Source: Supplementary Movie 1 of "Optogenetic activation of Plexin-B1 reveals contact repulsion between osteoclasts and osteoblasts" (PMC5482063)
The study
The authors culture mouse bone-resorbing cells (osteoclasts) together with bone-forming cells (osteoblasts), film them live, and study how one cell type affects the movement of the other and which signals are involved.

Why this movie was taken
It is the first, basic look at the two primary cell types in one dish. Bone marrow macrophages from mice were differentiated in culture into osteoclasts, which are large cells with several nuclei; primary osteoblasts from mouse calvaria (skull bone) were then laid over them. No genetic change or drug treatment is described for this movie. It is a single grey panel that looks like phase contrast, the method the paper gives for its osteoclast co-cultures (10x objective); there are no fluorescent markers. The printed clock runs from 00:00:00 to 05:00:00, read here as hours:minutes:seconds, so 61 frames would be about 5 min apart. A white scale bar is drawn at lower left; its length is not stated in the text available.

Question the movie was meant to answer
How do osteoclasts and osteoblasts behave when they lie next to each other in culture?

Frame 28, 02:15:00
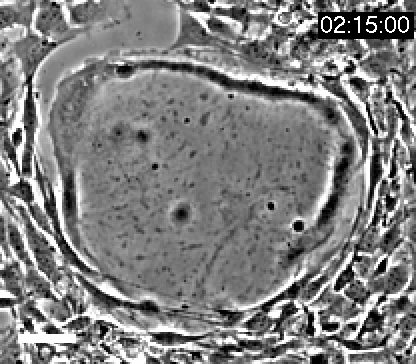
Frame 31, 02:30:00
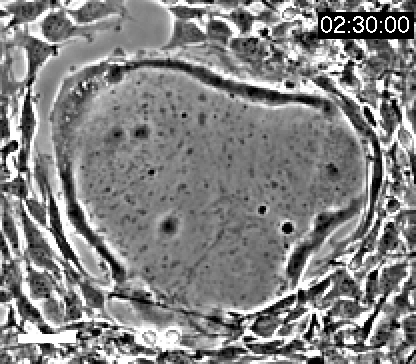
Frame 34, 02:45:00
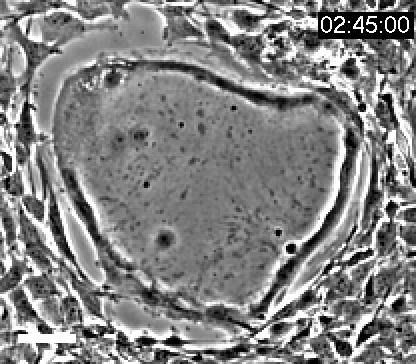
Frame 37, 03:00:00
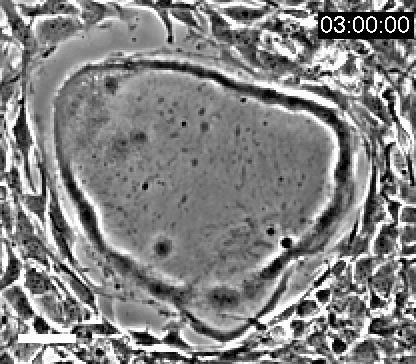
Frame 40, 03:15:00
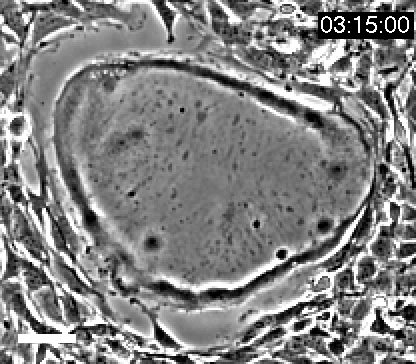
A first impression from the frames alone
Osteoclast interior moves against its own edge: contents shift outward as the margin contracts and inward as it spreads. Seen: in several later cycles the round granule lies nearer the margin when that flank is contracted (about 02:05, 03:15 to 03:25, 04:05, 04:40). It shifts back toward the cell centre as the flank re-spreads (02:05 to 02:25, 03:30 to 03:40, 04:05 to 04:15, 04:40 to 05:00), by roughly a quarter to two-thirds of a scale bar, judged by eye. If bulk cytoplasm simply flowed into a new lamella, the granule should follow the edge outward. Inference: the contracting rim draws in the internal meshwork, probably by actomyosin or by microtubules linked to the cortex, and spreading releases it. This would also explain why nuclei join the bands and organelles point toward them. The early contraction near 01:15 does not clearly fit, and no force is measured.

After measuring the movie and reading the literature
Giant bone-eating cell's contents move against its edge
In one giant bone-resorbing cell, contents near one side slid outward in each of five pull-ins of that side and back inward in each of five re-spreadings; what drives this was not tested.

What is missing comes first: this is one cell; flank states were scored by hand after seeing the tracks; the automatic tests are weaker; and no test of cause was possible.

Seen. The lower-right flank of this giant osteoclast alternates between spread and contracted, the latter with a thick dark band and bright inner halo. Two dark granules behind it moved outward, net, in 5 of 5 contractions and inward in 5 of 5 spreadings: the large one +24, +12, +20, +16, +30 and -20, -17, -39, -33, -43 px, with a scale bar of about 58 px. Direction matched flank state in 84% and 89% of 37 intervals (shift p=0.027, unblinded). The osteoblast field moved only 0.4 px per frame, and texture flow faded from about 4 px near the flank to under 1 px on the far side, so neither drift nor whole-cell sliding explains it. A dark spot near the bottom flank agreed in 4 of 4 contraction and 4 of 4 spreading windows. The clearest opposed motion is frames 54-58: band in by about 20 px, granule out by 30.

Against. Automated edge tracing gave r=-0.26 (p=0.13) for the large granule and opposite signs in only 57% of steps. An automated band score gave p=0.27 at zero lag. A whole-perimeter test had mixed signs. The large granule slipped back 4 px in 33-36 while the band still advanced, and moved inward in 42-44 while the upper part of the flank was contracting. Nothing locks cleanly before frame 24.

Meaning. Near this flank the sign is wrong for squeezing inward or for following the spreading edge. The rim looks like a place of convergence on contraction. Active pulling is plausible but untested; passive filling of a thickening rim would look the same. 'Release' is not established, because during some returns the flow points to another contracting flank.

Other movies cannot test it: 0 of 5 opened had a comparable cell. The source paper uses this movie for the gap and osteoblast repulsion. The nearest opened paper, PMC3349023, reports moving osteoclasts among osteoblast-like cells without this motion in the passages found. Cortex-driven cytoplasmic flow is known in other cells (abstracts). What remains new is the measurement in one osteoclast; blind scoring, more cells, labelled myosin and ROCK inhibition are the next tests.

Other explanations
1) Stage drift or whole-cell shift: background 0.4 px per interval, far landmarks nearly still; <3%. 2) Tug of war between flanks: contents move toward whichever flank contracts, so the return is not release. For: 27-30 and 42-46 flow directions, and 30-33 fans to two flanks. About 0.3 as main cause of the return; untested formally, compatible with pulling. 3) Passive volume redistribution: rim rounds up through lost adhesion or membrane tension and cytoplasm fills it; same kinematics, not separable; about 0.35. 4) Contents simply following the spreading edge: wrong sign at this flank. 5) Microtubule/dynein pulling of organelles: untested; granules and texture moving together favour bulk motion; about 0.1. 6) Phase-halo illusion of nearness: excluded for the granules, because absolute positions move; but the halo does make edge position uncertain. 7) Scoring bias from unblinded flank states: possible inflation of agreement (automated tests are weaker), but the granule reversals themselves are independent of scoring.

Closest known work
Nearest opened: PMC3349023 (passages): live osteoclasts among osteoblast-like cells; they move, osteoblasts make space, compartments form and split. Same cell type and culture; no interior-against-edge motion in passages found. PMC8639228 (passages): LifeAct podosome belts shift within minutes; no organelle flow found. PMC10834693 (passages): RhoA/ROCK and GEF-H1 affect osteoclast belts, but ROCK inhibitor alone did not change podosome organization, so it does not show a contracting rim. Abstracts only: PMC5550915 (retrograde actin flow in fusion zones, NOT in the podosome belt or ring, which does not favour actin flow at a belt); PMC10645513, PMC10866705 (cortical contraction moves cytoplasm in embryos/oocytes); PMC11378911 (Rho active in retractions). Left as new: the measured opposed, reversible motion in one osteoclast. From memory, untested: lamella/cell-body convergence zones (a check did not return them).

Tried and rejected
First greedy tracker lost granules at frames 40, 52, 59-61; replaced by anchored path-linking. Small granule in frame 51 corrected by hand; spots C and l kept the first tracker. Perimeter-wide band detection was contaminated by osteoblast borders, mixed signs. Automated inner-halo edge weak; automated band score not significant at lag 0. Hand scoring gave the clear result but was not blind.

